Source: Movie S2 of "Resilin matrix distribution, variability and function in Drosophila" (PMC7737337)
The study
Resilin is an elastic extracellular protein matrix of insect cuticle. The authors map where tagged Resilin lies in the body of Drosophila melanogaster, including the wing articulation in the thorax, and use RNA interference and Crispr/Cas9 to test what the protein does in adult flies.

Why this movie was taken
It is the wild-type reference for a tethered-fly test; a matching movie shows a fly with pro-resilin knocked down. A single adult wild-type female is glued to a thin metal needle (127 µm in diameter, which can serve as a rough scale) and filmed with a microscope eyepiece camera to record the mobility of the wing articulation. One panel, ordinary colour imaging: there is no fluorescent marker, and colours are those of the fly and the lighting. No clock or scale bar is seen in the frames checked, and the frame rate is not stated. Many consecutive frames in the file are duplicates.

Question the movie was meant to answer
What do the wings of a tethered wild-type fly do over the recording, and how are they held and moved at their base?

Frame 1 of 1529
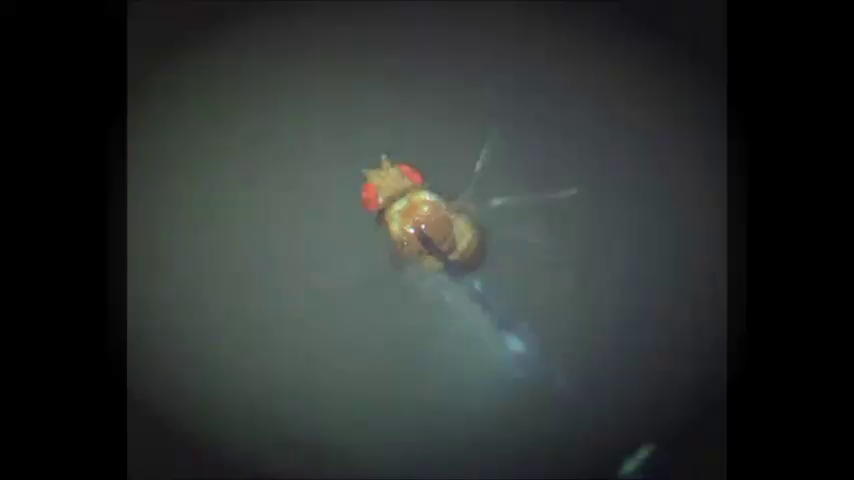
The fly is most likely already beating its wings. The abdomen is bare, whereas resting wings would lie folded over it. On the fly's right side, two thin pale streaks diverge from near the wing base, and on its left a faint translucent fan trails backward beside the needle. These could be glints and blur from wings moving faster than the exposure, with the streaks marking positions where the wing slows or catches light. A single still cannot exclude wings simply held open, or legs and needle contributing to these shapes.

The female is seen from above, with the dark needle fixed to her dorsal thorax, so her body is held while the hinges remain free. In *Drosophila*, two opposed sets of stretch-activated power muscles deform the thoracic box, and the hinge sclerites convert this small distortion into wing strokes at roughly 200 per second. Small direct muscles set stroke angle and fold or extend the wings, and losing foot contact commonly triggers flight. Resilin in the articulation is thought to act as a rubber-like spring, storing and returning energy each stroke; no Resilin is visible here. This wild-type fly sets the baseline for how an intact hinge holds and moves the wing, against which the knockdown is judged.

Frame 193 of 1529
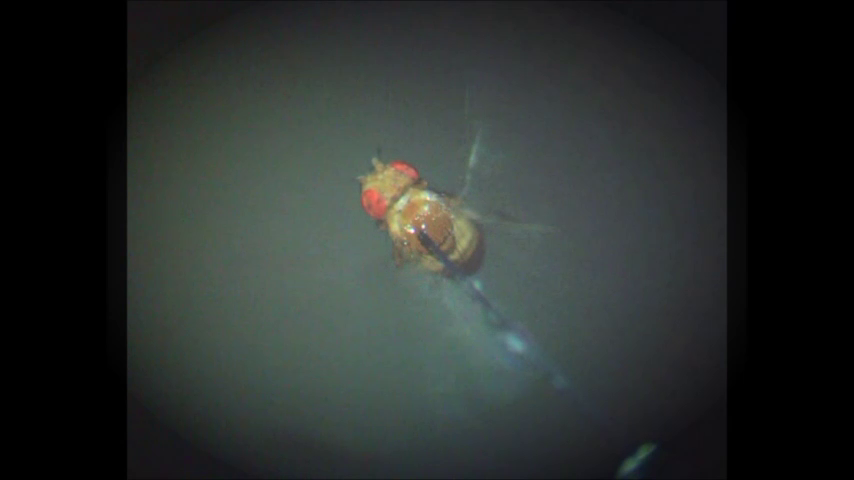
The fly is probably steering with her wings while she keeps beating. On the right, the rear streak holds its position at first, then swings toward the abdomen in two quick steps and fades to a thin haze, while the front streak creeps forward, so the angle between them opens from about 70° to roughly 105°. If the streaks mark the turning points of the stroke, the right wing is sweeping a wider arc. Small direct muscles at the hinge, rather than the power muscles, are known to trim amplitude this way (PMC3965381). The blurred fan persists on the left, dimmer next to the needle by the end, but too diffuse for its stroke to be measured.

The female also turns her head leftward by about 17°, from a rightward offset into line with her body, while the tethered thorax stays still. The turn begins near the middle of the interval, and its two fastest steps fall together with the two steps of the rear streak. Head and wing steering are often coupled in tethered *Drosophila* (PMC3922834), and a larger right stroke would favour a left turn, so this coincidence makes one steering manoeuvre likely. A moving leg, or a changed wing tilt catching less light, could still explain part of the streak's shift.

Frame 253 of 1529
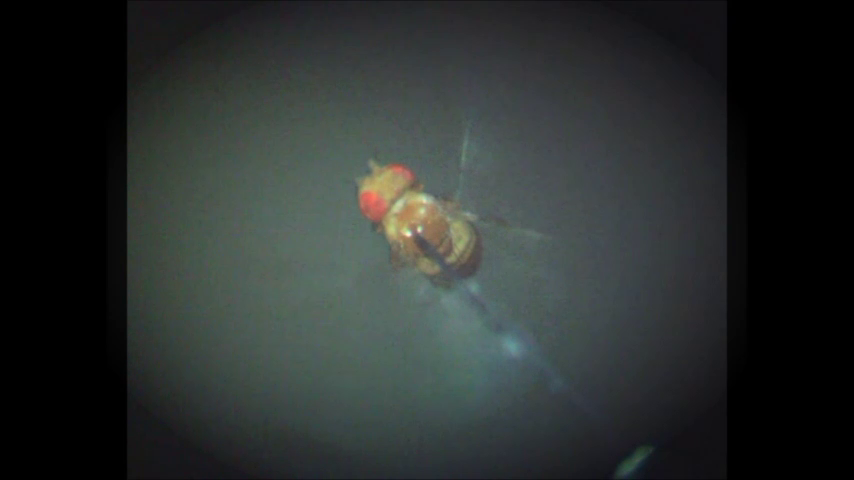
The female keeps flapping and probably steers harder, with no sign of stopping or folding her wings. On her right, the front streak tilts about another 10° forward and the rear one stays swung back toward the abdomen, so the angle between them widens further, to around 120°. The rear streak also sharpens and dims from moment to moment, as expected if the camera catches a wing near its turning points at varying phases of a much faster beat, but the widening itself lasts. This strengthens the case for a wider right stroke. The left wing remains a blurred fan, fainter beside the needle, which would fit a changed left stroke but is too diffuse to measure.

From about midway her thorax drifts steadily toward her left, by some 55 µm or almost half the needle's width, and loses sharpness while the needle shaft stays still and equally sharp. Her body is therefore probably being pulled or tilted on its glue joint, as unequal forces from the two wings could do. At the same time a brownish structure emerges beside the needle at the rear of the abdomen and stays to the end. It is probably a hind leg or the abdominal tip; a leg bracing against the needle could also displace the thorax. The head keeps its turned position relative to the thorax.

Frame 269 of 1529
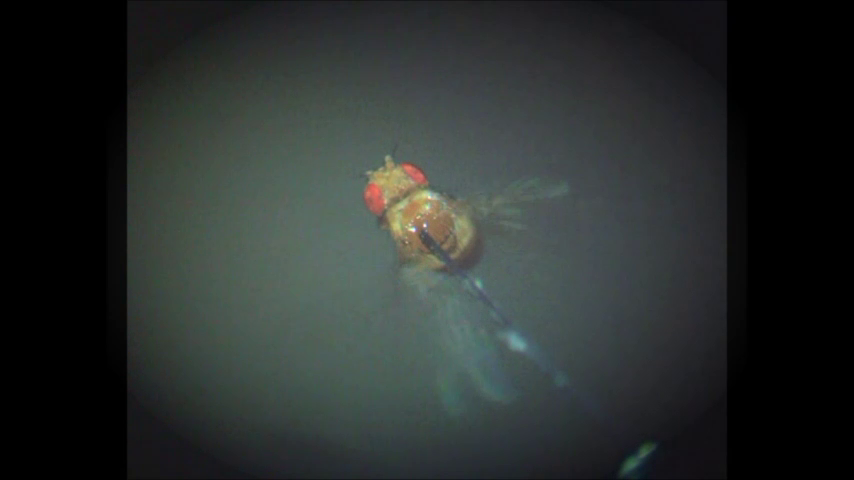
The female has probably broken off full-power flight, abruptly, and now holds both wings spread while they make smaller or slower movements. Between one distinct image and the next, the two widely separated streaks on her right give way to a compact wing fan lying between them, and the left haze resolves into a translucent blade. This supports the earlier reading of the streaks as stroke limits. The wings are not still: the left blade narrows, then doubles, and the right fan tightens and spreads again, as if each wing moved or twisted during the exposure.

In the same step her head swings back rightward by about 18°, undoing its whole left turn, and her thorax springs back across its earlier position and sharpens, while the needle stays put; the brownish part behind the abdomen disappears. Steering posture and body displacement thus end together with the beat, as expected if the beating wings had been pulling on the body. Because the needle's position and sharpness do not change, refocusing is unlikely, though a cut or a changed exposure cannot be excluded. When the stretch-activated power muscles lose neural drive, their oscillation is known to die away. Hinge muscles and elastic cuticle probably keep the wings extended, since neither folds over the abdomen, though Resilin's share cannot be judged here.

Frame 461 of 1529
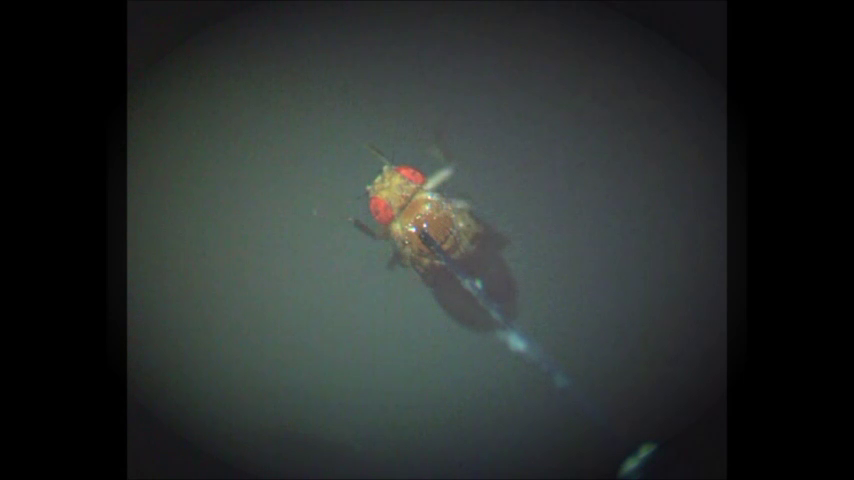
The female stops moving her wings and parks them one after the other, and her legs then take over as the moving parts. At first the left wing is held still, slanting out and backward, translucent with its veins visible, while the right wing is already drawn back as a dark blade beside and behind the thorax. After that pause the left wing swings in within one quick step, and both form a dark, two-lobed shape behind the thorax that keeps its outline, with a sharp corner near the right hinge, to the end. The wings probably slant back and down; the abdomen is hidden, either behind the thorax or beneath them.

In flies, muscles on the third axillary sclerite are known to swing the wing back. Parking in turn suggests that each hinge's own muscles set its retraction, so this intact hinge probably permits both wide strokes and compact rest.

As the wings stop, a pale right leg stretches sideways from beside the hinge, sweeps backward and withdraws, then reaches out again. Forelegs project beside the head, a left leg repeatedly extends and withdraws, and late on a pale limb rises beside the right eye. This is probably searching for a foothold, since flying flies usually tuck their legs, although grooming is possible.

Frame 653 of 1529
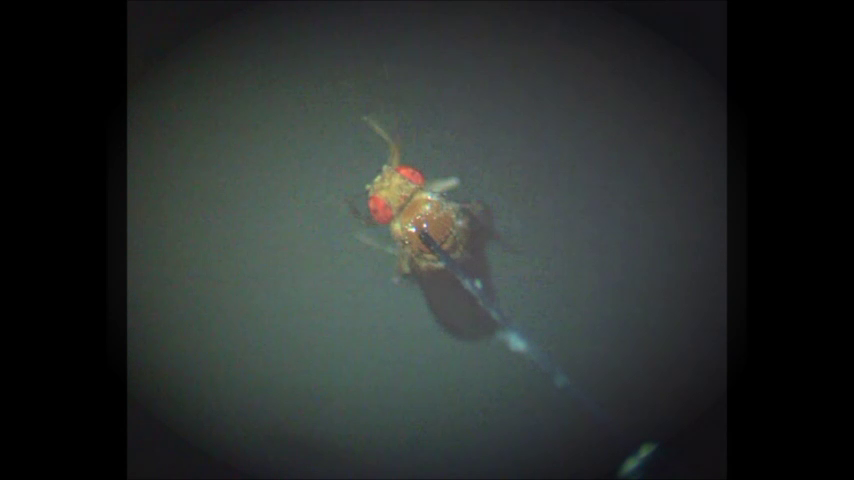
The female keeps her wings parked while her legs alternate between strokes along the wing and outward reaches, so the flight motor stays off as the leg motor circuits remain active. Early on, a pale, bent leg on her left, probably a hind leg, lies over the edge of the parked left wing, swings off it and returns several times. Flies are known to clean themselves by sweeping their legs over the wings (PMC5860874), and the repetition makes wing grooming the likeliest reading.

Around and after this, a left foreleg reaches ahead, swings outward and draws in, a right foreleg projects ahead of the eye for long stretches, and a long right leg stretches sideways and withdraws more than once. Such repeated reaching with no surface underfoot fits foothold searching.

The parked outline holds until the last step, when its right lobe narrows and the dark shape lies mostly left of the needle. The right wing may have slid inward or tilted, or the abdomen swung left; a leg could have pushed either one. Neither wing visibly re-extends, so the hinges remain in their rest configuration.

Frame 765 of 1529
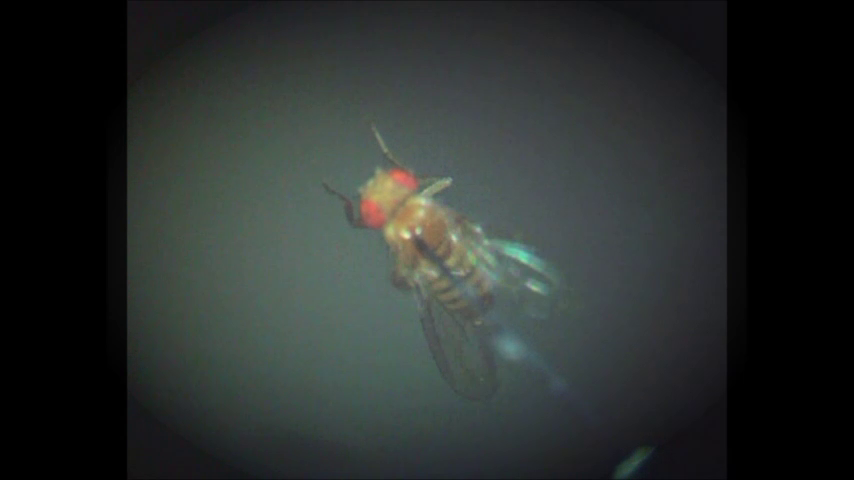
The female now lifts her abdomen and then opens both wings, right before left, without visibly resuming full flight. The banded abdomen rises into view between the two dark lobes and covers part of them. The parked wings therefore probably slant back and downward beside the abdomen, looking short and dark, rather than lying flat on top of it, although a shadow could contribute.

A pale hind leg repeatedly bends over the left wing, stretches outward and returns. These renewed strokes fit hind-leg grooming of the wing or abdomen, while the forelegs stay extended ahead of the head.

Late in the interval the right wing swings out first, its base veins catching light and its tip showing as a small dark patch away from the body, while the left wing stays dark and short under the hind leg. In the last step the left wing follows, giving way to a longer, translucent blade with visible veins, so the two form an open V, and the right wing glints and looks doubled. The wings were probably raised and twisted at their hinges. Small direct muscles are known to reposition wings this way without the power muscles' rapid oscillation, but a tilted body would also change how the blades look. The right glint may mean that wing is still moving.

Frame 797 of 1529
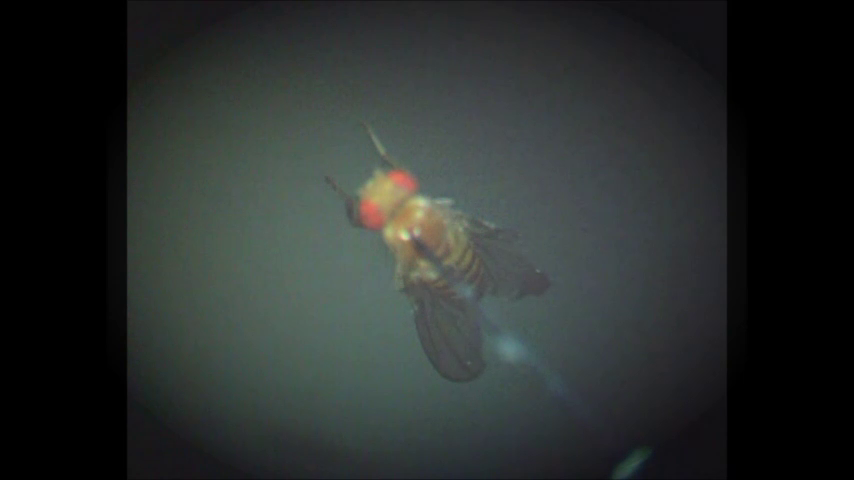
The female flicks her right wing repeatedly on its own, then lets both wings and the abdomen settle toward their earlier posture. The right blade switches between a dark, dark-tipped fan and a set of bright streaks at least three times, while the left wing keeps its outline and veins. The power muscles deform the shared thorax and are known to drive both wings together, so one-sided flicks more likely come from small direct muscles at the right hinge. A leg is a serious alternative: slender pale strands lie along that wing's front edge during the second flick, and a bent pale leg then shows between the wing and the abdomen, so a grooming hind leg may be pushing the blade. A bent leg also juts out beside the left hinge, yet that wing hardly moves.

Afterward the exposed banded abdomen shortens, probably as its tip lowers, and both wings gradually darken while the left looks shorter. They are probably tilting down again, though they remain a V rather than closing. Beside the right eye, the pale limb withdraws last. Full flight does not resume.

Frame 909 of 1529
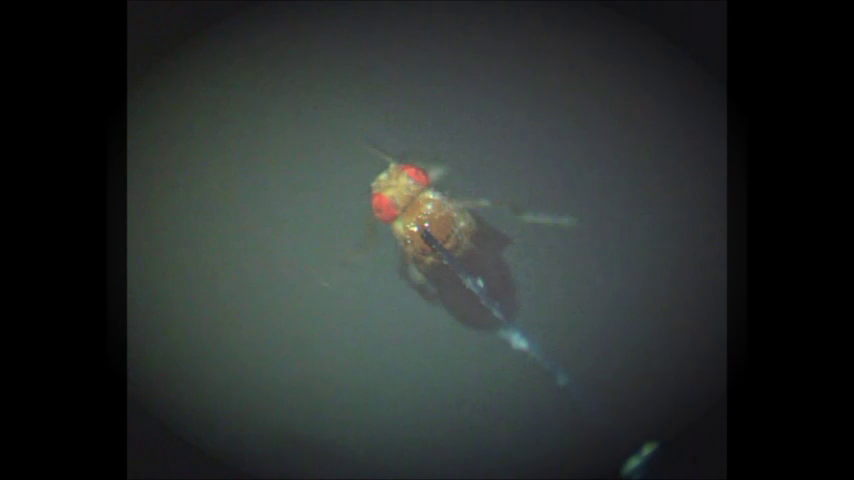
The female now closes both wings, turning the open V back into the compact parked posture. The V holds at first, with the right blade ending in a dark, ragged tip. Then both blades swing inward in two quick steps: the right darkens and draws in while the left still reaches far back, and next the left joins it beneath the needle. Most of the banded abdomen disappears at the same time. They stay there to the end, with the same two lobes as the earlier rest, so the hinges return to a repeatable position after wide excursions. Veins at the wing bases cross the rear of the thorax, but whether the blades cover the abdomen or it has bent down out of sight cannot be told from above. Third axillary muscles probably pull both wings back; Resilin's share remains unseen.

The right wing's outer edge again carries a sharp corner near the hinge once parked. Its return in the same place suggests a fixed feature, such as a basal lobe seen at an angle, a crease or a damaged margin.

Her legs remain active. Right limbs extend, withdraw, then reach sideways again, while a left leg bends and straightens near the wing base. The sideways reaches fit foothold searching; the left leg could also be grooming.

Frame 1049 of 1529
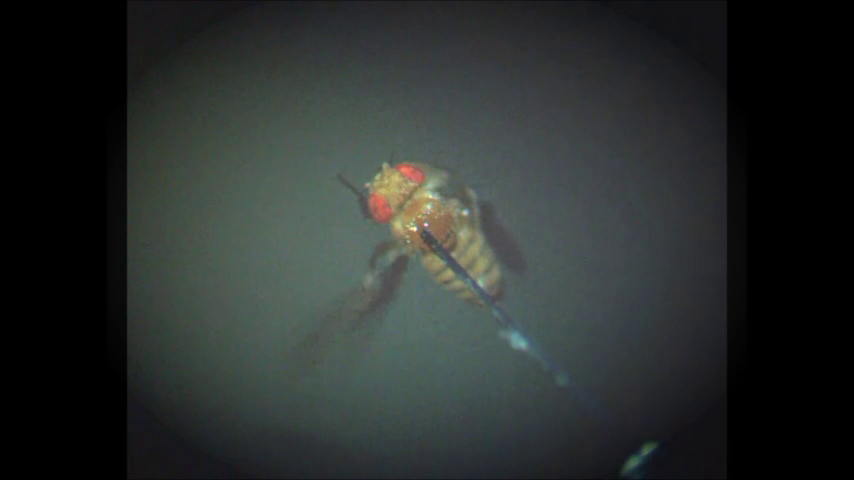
The female keeps her wings parked through most of this interval, then exposes her abdomen and repeatedly flicks the left wing out alone, still without visible full flight. The rest outline first persists while her legs cycle. A pale left leg angles back beside the wing, and its tip then lies over the wing's edge as another leg reaches outward, so grooming and foothold searching may be mixed.

Next the banded abdomen reappears, probably raised, with a wing on each side. A pale abdomen directly beneath translucent wings should have shown through them, so it was probably bent down while they were parked. The left wing then leaves and regains its place beside the abdomen several times, blurred whenever it is out and dark and sharp when back, before it projects sideways in the last image, narrow as if twisted edge-on. The right wing stays back throughout.

Because the power muscles drive both wings together, direct hinge muscles probably swing the left blade. The bent, pale leg that lies at its base during several of the outward moves could instead be pushing it, perhaps while grooming. Either way, the intact hinge lets one wing extend, rotate and recoil independently.

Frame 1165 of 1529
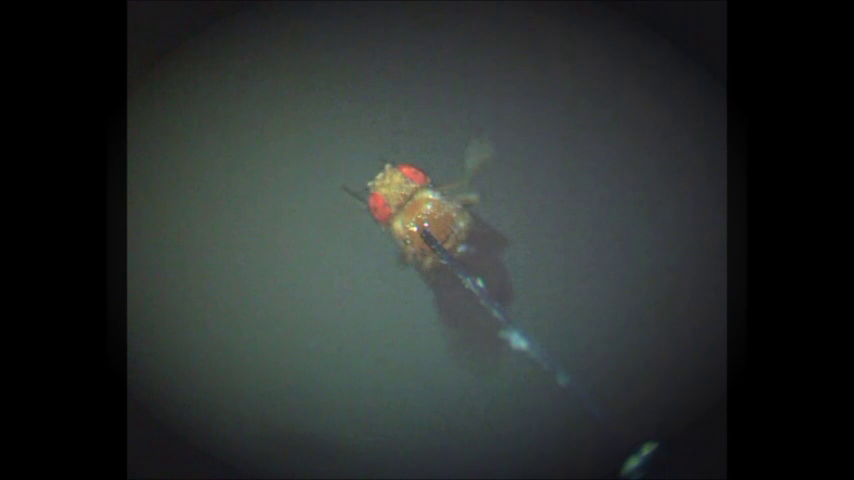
The female flicks her left wing once more, holds it out in a sustained one-sided extension, then brings both wings back to rest. The left blade first snaps back beside the abdomen, then sweeps forward so fast that a single image shows it spread over a wide arc. It settles straight out from the thorax, narrow and dark as if twisted nearly edge-on, and stays there, edging slightly forward. It then doubles as it wavers, sweeps back in a blur and lies broad beside the abdomen. The right wing stays back while the left is out, but as the left returns it also opens outward, glinting and blurred, before closing.

The one-sided hold supports direct muscles at the left hinge over the shared power muscles. A leg push now seems less likely, because a pale hind leg points rearward while the wing is held out, though a hidden middle leg remains possible. The return is two-sided, so the hinges are not always moved singly.

The abdomen swings rightward during the return, then its bands disappear as the wings converge. It probably bends down while the third axillary muscles retract the wings; some overlap by the wings is also possible.

A right foreleg stays extended beside the eye through most of the sequence, then withdraws as another right limb sweeps outward, blurred, probably searching for a foothold. The hinge has again passed between extension, rotation and rest without visible full flight.

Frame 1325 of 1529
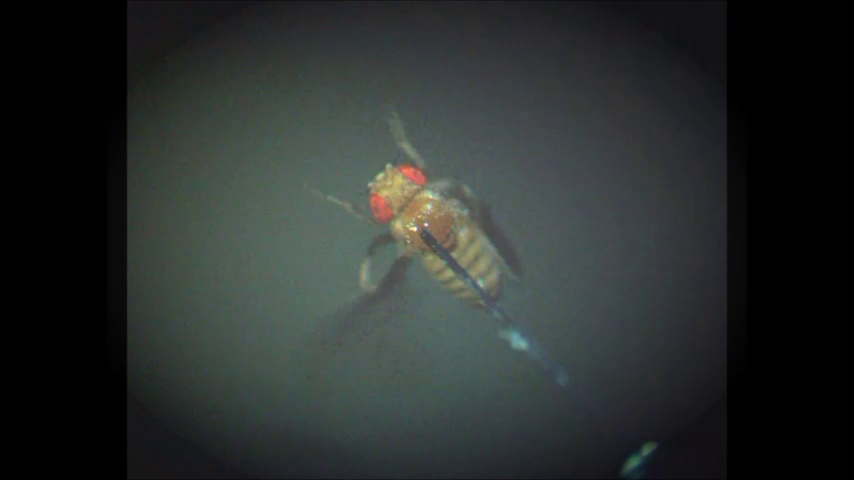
The female rests with her wings parked while her legs cycle, then raises her abdomen and opens both wings, repeating her earlier switch out of rest without visible full flight. For most of the interval the wings form one compact dark outline. A long right leg stretches outward and withdraws, and a pale left leg angles back beside the wing and pulls in, again mixing possible grooming with foothold searching.

Later the left wing briefly swings out and lengthens, then returns, and the dark outline shortens as pale hind-leg strands lie over it, probably as the wings tilt or the abdomen curls further down. The banded abdomen then emerges over several images, with the left wing dark and broad beside it. In the last one the left wing is held obliquely out and blurred toward its tip, and the right is narrow and dark beside the abdomen, as if nearly edge-on. Both forelegs reach ahead of the head.

Direct hinge muscles probably set these unequal wing positions. A bent left leg near the wing base revives the possibility of a leg push that I had downgraded. The recurrence shows that the intact hinges repeatedly leave and regain rest.

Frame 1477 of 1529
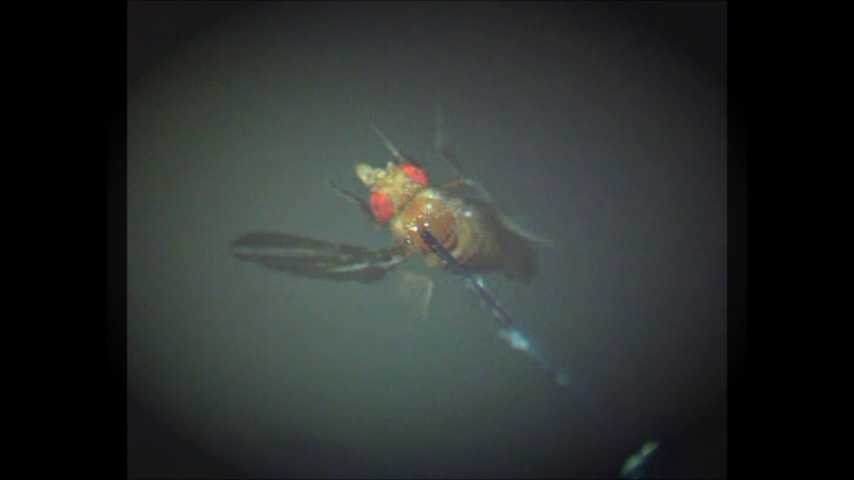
The female draws both wings back beside her abdomen, then extends the left one alone and holds it out. The left wing first lies close along the abdomen, with pale leg strands across it, probably a grooming hind leg. It then looks short and blurred, probably tilted and moving, before swinging sideways and slightly forward. It stays extended while narrowing and showing bright lengthwise streaks, as if rotating about its long axis.

The right wing stays back, so direct muscles at the left hinge are again the likelier drive than the power muscles that move both wings. The visible left hind leg changes position while the wing remains out, which weakens the leg-push idea, though a hidden middle leg could still prop it.

Late on, a pale knob extends ahead of the head, most likely the proboscis. The abdomen's bands then disappear as it probably curls down and rightward, partly behind the right wing, and a long right leg stretches out. Several motor systems are thus active without visible full flight.

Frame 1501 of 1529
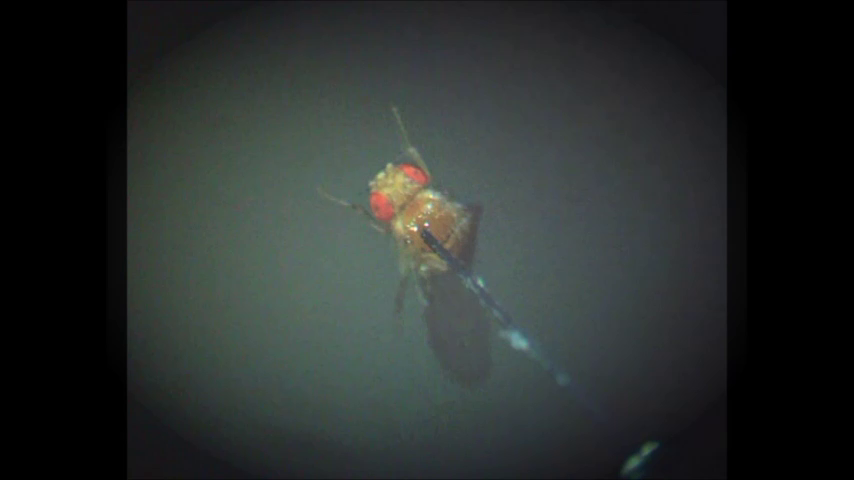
The female retracts her extended left wing in a graded sweep, ending the one-sided extension without visible full flight. The blade blurs as it leaves the sideways position, then passes through successively more rearward angles until it lies back beside the needle. It also changes from a narrow, streaked profile to a broad, dark one, so the hinge probably rotates the wing flat while drawing it back. The third axillary muscles are known to retract the wing, and smooth passage through intermediate angles fits their pull, with elastic recoil possibly helping; Resilin's share cannot be separated. The wing finally looks shorter, probably tilting downward toward the parked posture.

The abdomen's last visible bands disappear as it probably curls under, leaving a dark, sharp-cornered edge beside the right thorax, probably the steeply tilted right wing. The probable proboscis withdraws early in the sweep. The right foreleg beats in a blur, folds, then reaches ahead, while the left foreleg stays out, so leg activity continues as the wing parks.

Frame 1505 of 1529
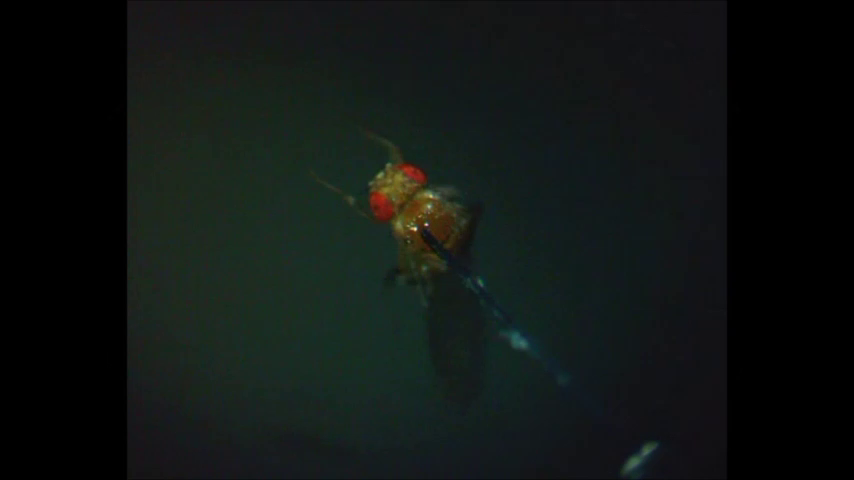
The female keeps both wings drawn back while her legs go on moving, so the left-wing retraction has held and full flight stays off. The left wing remains behind the thorax beside the needle, but its outline now reaches farther back and looks narrower. The hinge has probably turned the blade slightly or let it level out, so the downward tilt I inferred last time has not continued steadily. The scene dims abruptly, probably from a lighting or exposure change, so the wing's darkness no longer indicates its tilt and its edges are less certain. The sharp-cornered edge beside the right thorax, probably the tilted right wing, stays put.

The right foreleg swings inward across the front of the head and bends, while the left foreleg still reaches out. A dark left leg that trailed beside the wing is drawn up against the thorax, and a pale structure, probably another right leg, appears behind the right eye. This fits continued foothold searching, independent of the parked wings.

